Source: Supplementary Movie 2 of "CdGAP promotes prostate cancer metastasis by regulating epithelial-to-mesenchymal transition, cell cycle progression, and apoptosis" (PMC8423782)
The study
The authors change the level of CdGAP (ARHGAP31), a protein that switches off the small GTPases Rac1 and Cdc42, in human prostate cancer cell lines, and test cell movement, growth, survival and tumour formation.

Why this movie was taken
It is one of a set of wound healing assays. It shows PC-3 cells stably expressing a short hairpin RNA against CdGAP (shCdGAP); a separate movie shows the control-shRNA PC-3 cells. Cells were grown overnight on poly-lysine in a 96-well plate, scratched with a WoundMaker tool and imaged in an IncuCyte S3 about every 3 h for 27 h. Single panel, greyscale, no fluorescent marker described. The blue area and yellow line are overlays on the image; the paper does not explain them, but they probably mark the starting wound and the current wound edge. Printed clock 0 h to 1 d 3 h; scale bar 600 µm; field 1.46 x 1.97 mm.

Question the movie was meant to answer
How do PC-3 cells with CdGAP knocked down behave at a scratch wound over 27 h?

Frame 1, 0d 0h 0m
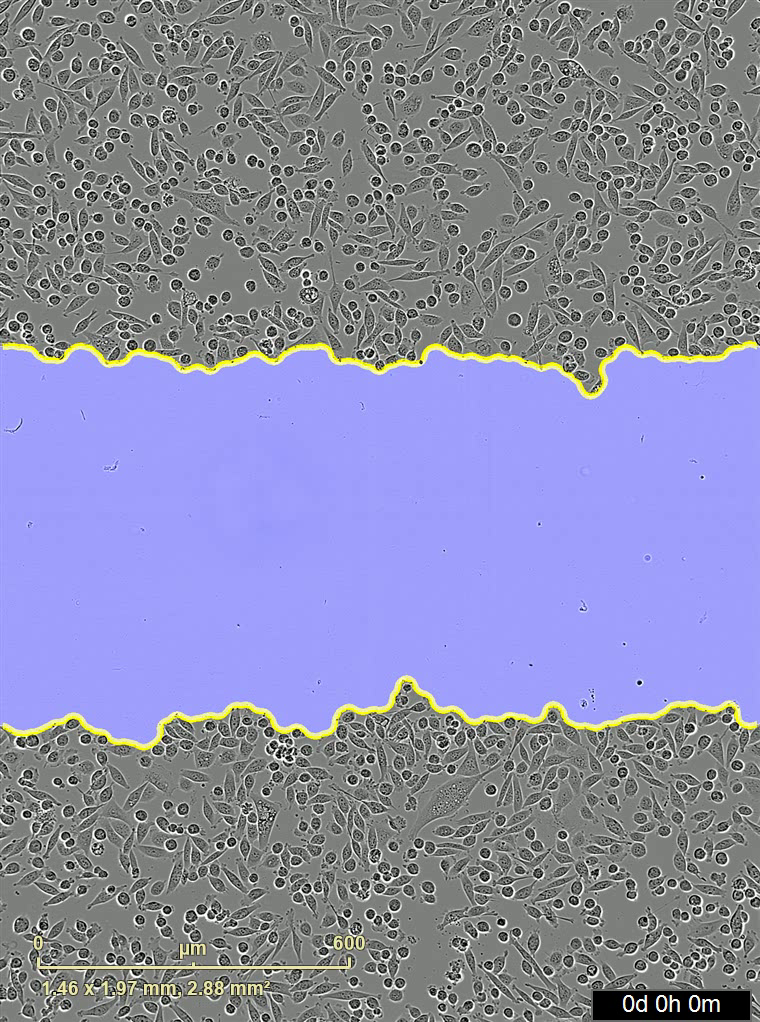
PC-3 cells, a human line from a prostate cancer bone metastasis, form a loose population rather than a tight epithelium, so each can crawl largely on its own. In crawling cells generally, Rac1 drives branched actin into lamellipodia and Cdc42 helps set polarity and filopodia, while integrin adhesions grip the substrate and RhoA-driven myosin retracts the rear. CdGAP promotes GTP hydrolysis on Rac1 and Cdc42, turning them off. Its knockdown could therefore raise protrusion and speed migration, or slow it if the cells need GTPase cycling to turn over adhesions and keep one front; CdGAP also has reported roles in gene regulation, including E-cadherin repression. The scratch tests which effect dominates, although over 27 h division and survival also affect closure, and only the control movie can show what the knockdown changes.

At 0 h the scratch has just removed a strip of cells, leaving a bare gap about 700 µm wide with only scattered debris. The cells on both sides are a mix of spindle-shaped, spread and many small rounded ones, with open substrate between them, so the layer is not fully confluent. The margins are ragged, and cells there show no broad lamellipodia or shared orientation toward the gap, so directed migration has not visibly begun.

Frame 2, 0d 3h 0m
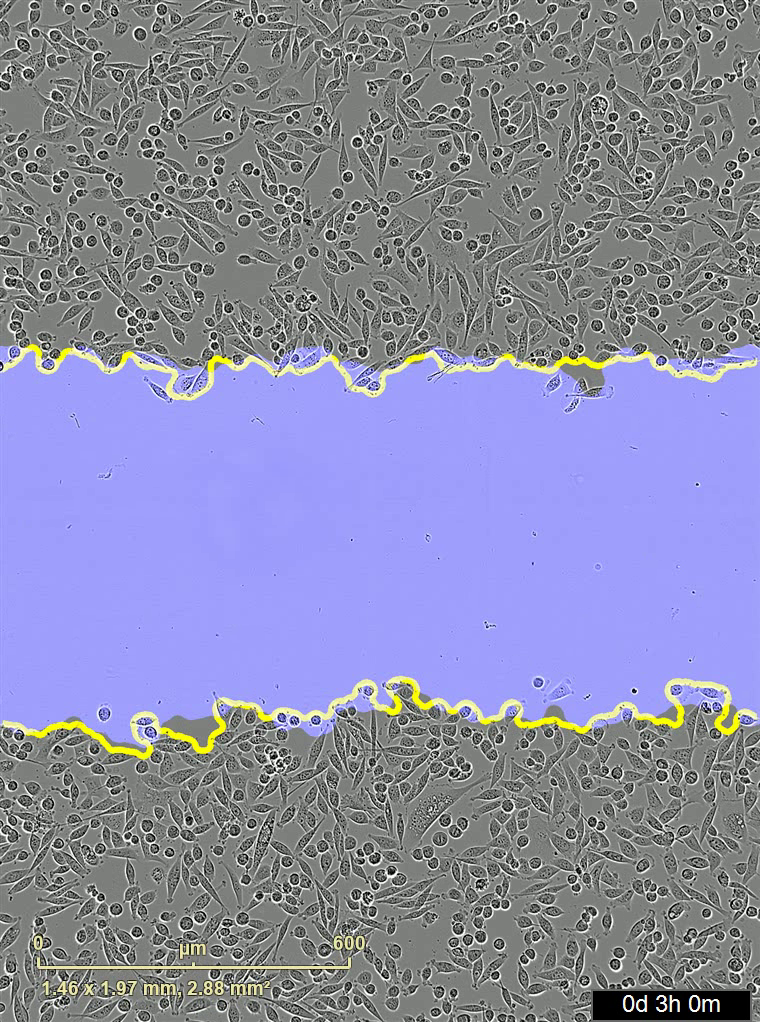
The knockdown cells have begun to enter the gap, mostly as individuals or small clusters. The field has slipped by about 15 µm toward the lower margin; allowing for that, the lower edge has gained about 19 µm on average, while the upper edge has made almost no net advance, although a few of its cells lie some 30-45 µm out. The furthest cells, off the lower edge, are roughly 65-85 µm past the starting margin. Some places that held cells at 0 h are bare substrate by more than the slip explains, as cells there moved off and were not replaced. A tightly joined sheet would tend to pull followers along; this patchiness fits weak cell-cell coupling.

Near the lower margin, some cells have lengthened and point toward the gap, so polarity is probably being set by free space ahead and crowding behind. Rac1-driven protrusion with myosin-driven rear retraction probably powers this, so losing CdGAP has not abolished crawling. Behind the margins, at least two large round cells carry a dark central bar that looks like a metaphase plate, so some rounding is mitosis; the rounded cells in the gap show no such plate and may just be loosely attached. Net closure is only about 3% and says nothing yet about speed relative to control.

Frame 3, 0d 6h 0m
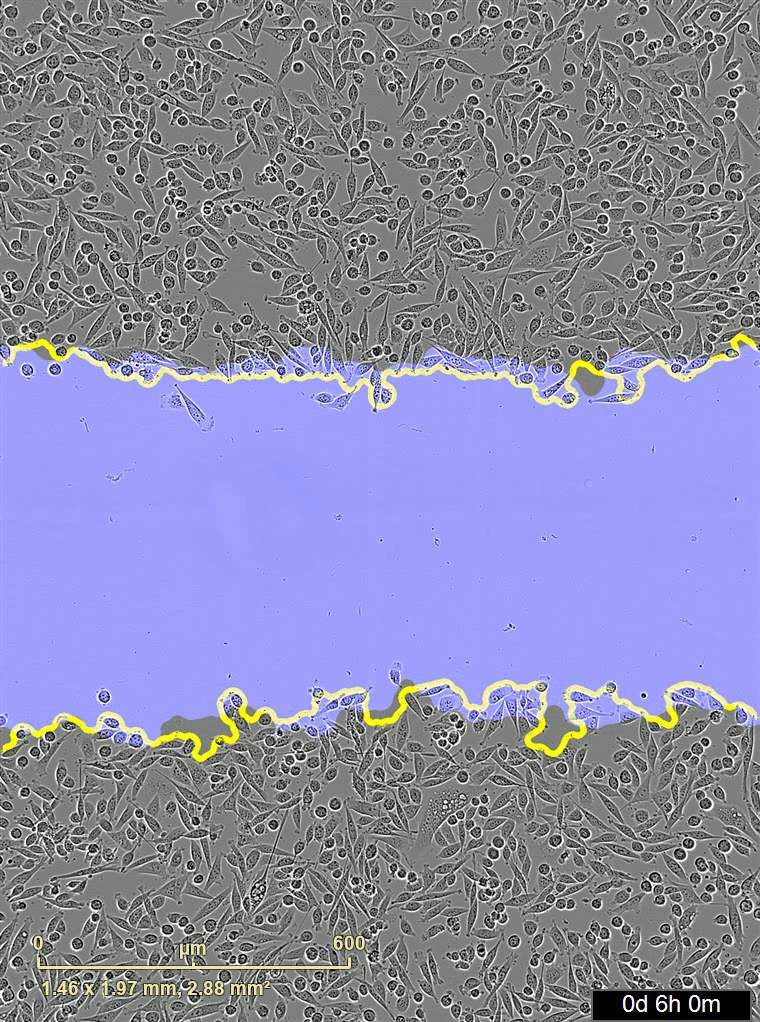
The knockdown cells are now polarising along more of the margin. Along the upper edge, many spindle cells point into free space and the front has become more continuous, yet once the drift of the field is allowed for it has gained only a few micrometres. The lower edge moves less evenly, with spread clusters separated by bare pockets, but supplies most of the gain, about 15 µm in 3 h. The gap has narrowed to roughly 650 µm, so only about 6% has closed: shape change is running ahead of net migration.

A few cells have broken away, the furthest now about 75-115 µm beyond the starting margin. At least two, one on each side, carry a broad fan facing the gap and a narrower body behind, the shape of a single lamellipodium. Losing CdGAP therefore does not stop these cells from building one dominant front, which probably means that other GAPs still confine Rac1 activity. The evener upper edge may reflect crowding that steers neighbours alike rather than firm junctions, since loners still detach. Rounded cells persist, some in pairs as newly divided daughters would be, though poor attachment cannot be excluded for the rest.

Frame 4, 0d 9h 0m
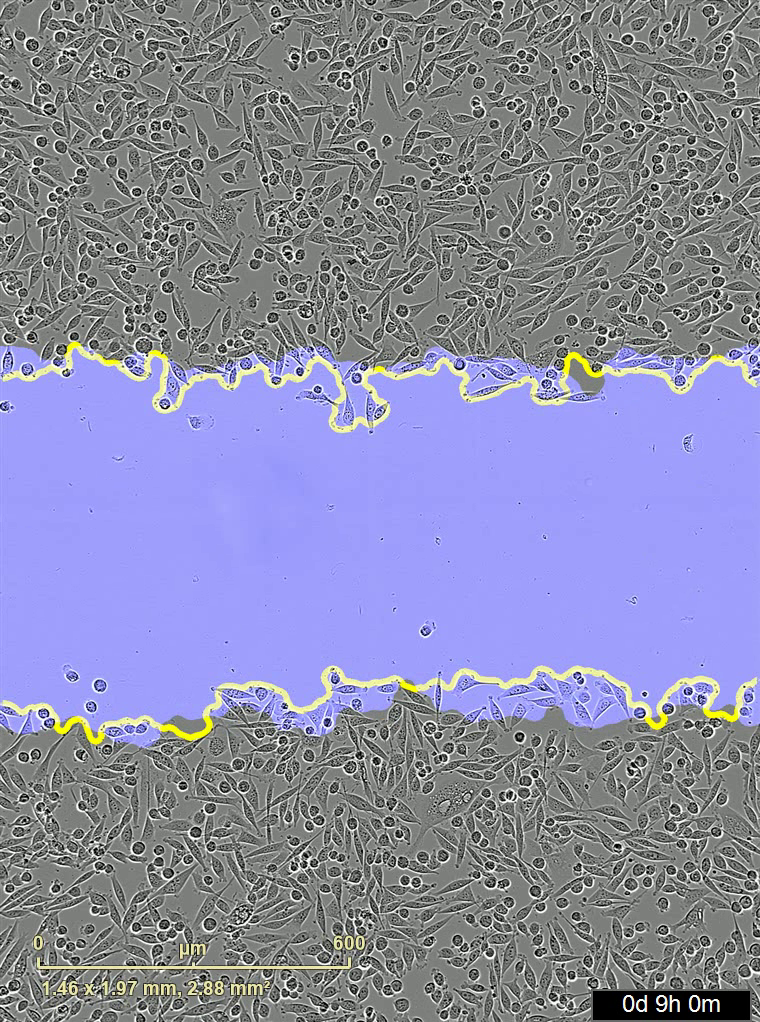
Closure picks up: the gap narrows by about 35 µm to 615 µm, against about 20 µm in each earlier interval, and most of that comes from the lower edge, at about 9 µm/h against 3 µm/h above. Along the right-centre of the lower margin, spread and spindle cells have filled bare pockets seen at 6 h, probably because followers crawl into free space beside leaders. The upper front has become ragged again: a small central group pushes inward while other stretches hold or slip back. Its earlier evenness was therefore transient, which favours loose crowding over stable junctions.

The most advanced cells are loners about 150-180 µm past the starting margin. The lower fan-shaped cell is probably the compact one now roughly 100 µm farther on, or just over 30 µm/h, though 3 h gaps leave its identity uncertain. The upper one moved only about 25 µm. A crescent-shaped cell with a thin lamella now sits where nothing lay at 6 h, so it crawled in fast or settled from the medium. Slow closure thus probably reflects inconsistent direction and uneven following more than inability to crawl; whether CdGAP loss causes this needs the control.

Behind the lower edge, a giant flattened cell has accumulated large vacuoles, perhaps swollen endocytic compartments or early stress.

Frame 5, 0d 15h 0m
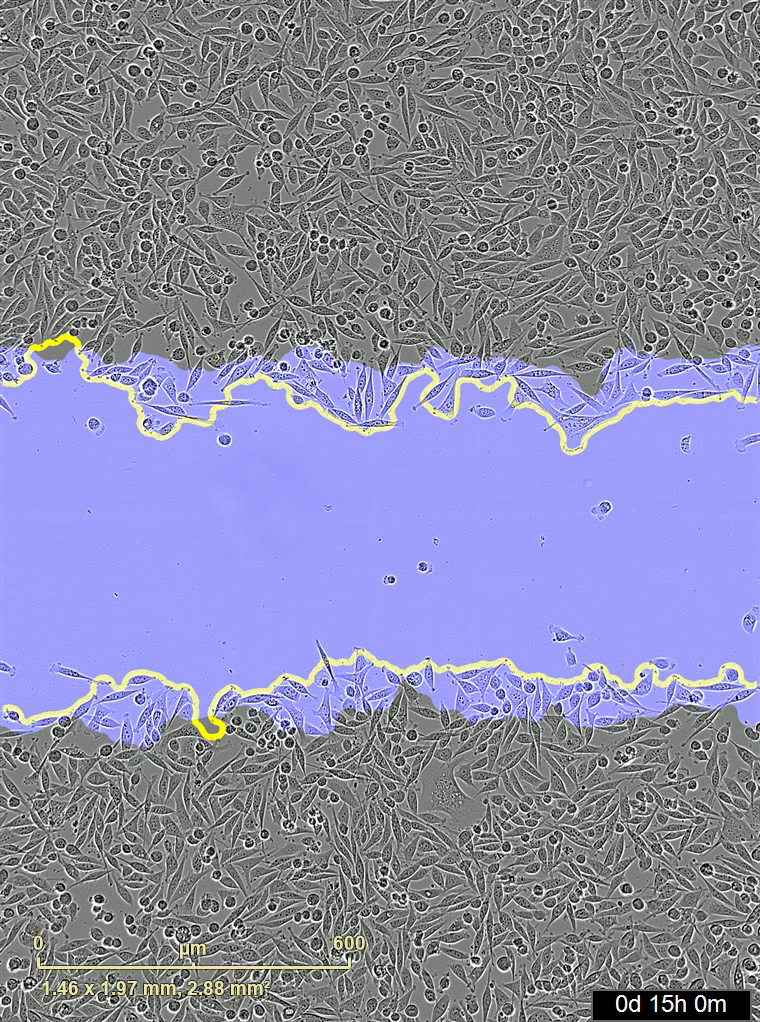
Closure continues over these 6 h as followers fill in behind leading knockdown cells: the gap narrows to about 540 µm, just over a fifth closed. The lead has switched sides, with the upper edge gaining about 7 µm/h and the lower about 5. The bare left stretch of the lower margin now holds a spread, multicellular lobe, while the right stretch advances only about half as far. Above, the small central group has become a wedge of parallel spindle cells, which weakens my 9 h emphasis on uneven following. Several cells at the upper front lie along the margin rather than pointing inward, so polarity is still not reliably coupled to the free space.

Loners now reach about 280 µm past the starting margins, but not all travel: the crescent-shaped cell off the upper edge has kept its shape and place since 9 h despite its lamella. Two small round cells lie near where the compact lower loner was heading, possibly its daughters. The three round cells off the lower left margin are no longer there, perhaps having respread. The population behind has covered nearly all the substrate left open at 0 h, so proliferation and spreading probably supply part of the advance alongside crawling. The giant cell behind the lower edge has lost its large vacuoles and spread wide.

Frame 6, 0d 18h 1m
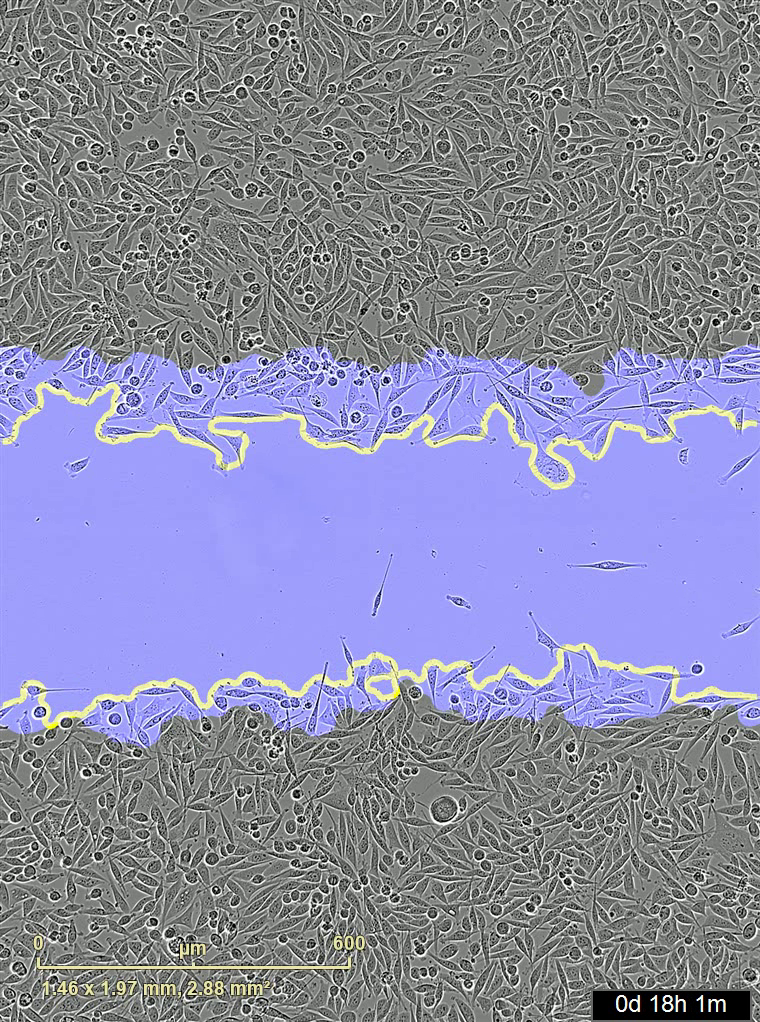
Closure quickens, with the gap now about 485 µm wide and 30% closed. The upper edge still leads, at about 10 µm/h, as knockdown cells fill the bare left bay and extend a lamella-bearing group toward the gap. The lower edge gains about 7 µm/h, more than it appears to, because the field has shifted by about 23 µm and hides most of its progress.

The two round central loners are no longer there; two slender, polarised cells lie nearby, probably the same pair respread. That supports, but does not prove, my guess that they were daughters, since reattachment would look alike. Another loner, if correctly matched, moved about 85 µm inward and is now bipolar and parallel to the wound, so fast crawling still lacks a fixed direction. The crescent-shaped cell off the upper edge has not moved for 9 h, and the front is closing on it.

Behind the lower edge, the giant flattened cell has apparently rounded into a sphere about 50 µm across, perhaps a polyploid cell entering mitosis, or one detaching. Denser packing behind both fronts fits continued proliferation alongside migration.

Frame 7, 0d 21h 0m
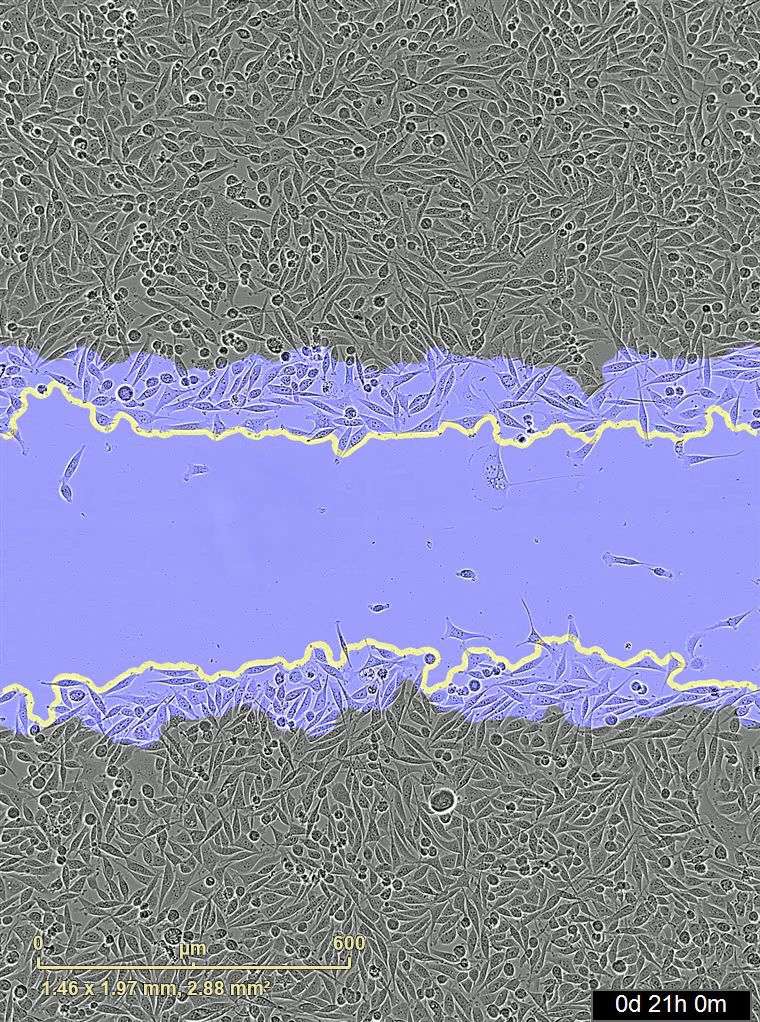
Both fronts keep creeping inward but more slowly, narrowing the gap to about 460 µm, a third closed. The upper edge looks stalled and the lower faster, but the field has shifted back by about 17 µm; corrected, the upper edge advances about 6 µm/h and the lower only 3-4 µm/h. The quick advance by 18 h was therefore not sustained. Spread cells fill the recesses of the central upper margin, making it straighter.

A large, vacuole-rich cell has left the upper front and apparently travelled about 100 µm, mostly along the wound, behind a broad curved lamella and trailing a thin tail. This knockdown cell can thus sustain one lamellipodium at about 35 µm/h; its lagging rear may reflect slow adhesion release, and its sideways path again shows speed without inward direction.

The bipolar loner is now two cells end to end, as is another on the opposite flank, probably after division, though neighbours could have joined. The central pair has shortened and moved slightly apart. The giant sphere remains round, which favours delayed mitosis or detachment over a normal, brief mitosis.

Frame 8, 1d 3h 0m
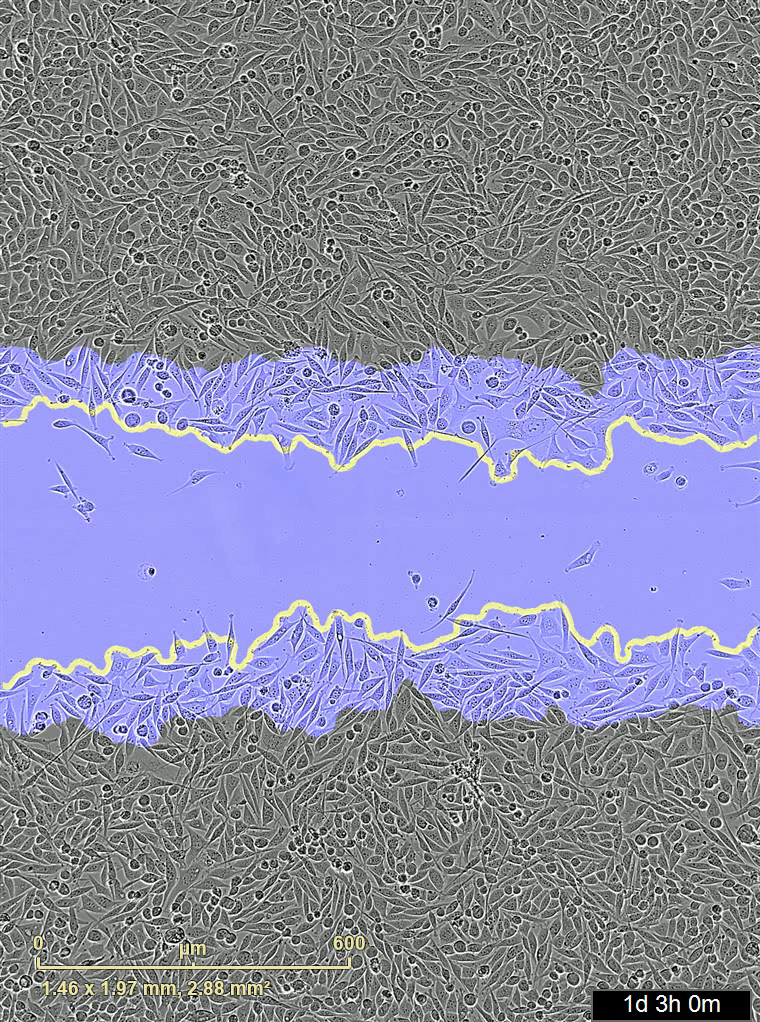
By 27 h the knockdown cells have closed a little under half the wound. The gap is about 380 µm wide, and the lower edge now leads, gaining about 9 µm/h against 4 µm/h above; their mean, 6.5 µm/h, is close to earlier rates, so this slow front persists without clearly accelerating. The lower front advances as multicellular lobes of packed, often inward-pointing spindle cells, while spread cells broaden the right-hand upper front. Division and crowding behind probably help push this: a round cell behind the upper front shows a plate-like bar, and hardly any bare substrate remains there.

Loners contribute little: the central pair now appears as two rounded cells, dividing or weakening in grip, and other isolated cells remain well inside the gap. The vacuole-rich cell is no longer out alone; a similar one sits within the upper front, so it was probably overtaken or turned back.

The giant sphere is gone, with granular fragments nearby, which makes death, perhaps after failed mitosis, likelier than completed division.

CdGAP-depleted cells thus protrude, polarise and migrate, but leave the wound open. In the matching control movie the gap falls from about 675 to about 205 µm, roughly 70% closed, so this well closes more slowly, although the control starts with a denser layer and its slowest third is no narrower than this wound.

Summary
CdGAP-depleted PC-3 cells entered the scratch as loosely coupled crawlers, with followers and a thickening population filling in behind them. Rac1-driven protrusion, integrin adhesion and myosin-driven rear retraction probably power this, though the movie shows shape and movement, not these molecules. At 0 h the bare gap was about 690 µm wide, and many cells behind it were rounded, with open substrate between them. By 6 h more cells were spindle-shaped, some pointed into free space and a few had a single broad front, but only about 6% had closed (650 µm). Between 9 h (615 µm) and 15 h (540 µm) multicellular lobes and wedges replaced patchy entry. The gap reached about 485 µm at 18 h, 460 µm at 21 h and 380 µm at 27 h, about 45% closed, with each edge averaging roughly 6 µm/h. Allowing for drift of the field, the two edges took turns: the lower led to 9 h, the upper from 9 to 21 h, the lower again at the end. Isolated cells ranged ahead but often turned sideways or stayed put. The layers behind filled nearly all their bare substrate, and plate-like bars in some rounded cells indicate mitosis, so division and spreading probably supplied cells to the fronts.

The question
Knockdown cells polarise, extend lamellipodia and migrate, but they advance slowly and unevenly and leave the wound open at 27 h. The key moments are 0 and 27 h for net closure, 6 h for early polarisation, 15 h for lobes and wedges, and 18 h for misdirected loners. The control-shRNA movie, measured alike, goes from about 675 to 205 µm, roughly 70% closed; its cells also enter singly and in lobes, but its edges average nearly 9 µm/h. That fits slower closure after knockdown and argues against the simple prediction that freed Rac1 and Cdc42 speed it. It is one well each, however: the control starts denser, and it closes unevenly, its slowest third still about 360 µm wide. Closure also mixes crawling with division, spreading and survival, so the movies do not show that crawling itself is impaired, or why. In other cells CdGAP supports motility: it takes part in TGFβ-driven breast cancer cell migration (PMC5837747).

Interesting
First, single cells apparently moved at about 35 µm/h while the fronts gained about 6 µm/h, and several loners or edge cells lay parallel to the wound. Direction, rather than motor capacity, may limit closure; in osteosarcoma cells crossing a stiffness boundary, CdGAP depletion reduced directionality (PMC3954768). Confidence is moderate, because 3 h gaps make cell identity uncertain. Tracking labelled nuclei every 5-10 min in control, knockdown and rescued cells, with a Rac1 or Cdc42 biosensor, would test it.

Second, a giant flattened cell behind the lower edge gained large vacuoles by 6-9 h, lost them by 15 h, was apparently a large sphere at 18 and 21 h, and had granular fragments nearby at 27 h. It may be a polyploid cell that died after failed mitosis. Confidence is low, from one cell, and similar granular clusters appear in the control. Histone and caspase reporters would test this, with counts in controls.

Third, many rounded cells became spread or spindle-shaped by 15 h, so incomplete attachment may have delayed entry. The control also began with many rounded cells yet closed faster, so this is unlikely to explain the difference between the wells. Confidence is moderate for the shape change, low for the cause. Matching starting density and comparing poly-lysine with fibronectin, with and without blocked proliferation, would separate adhesion from crowding.

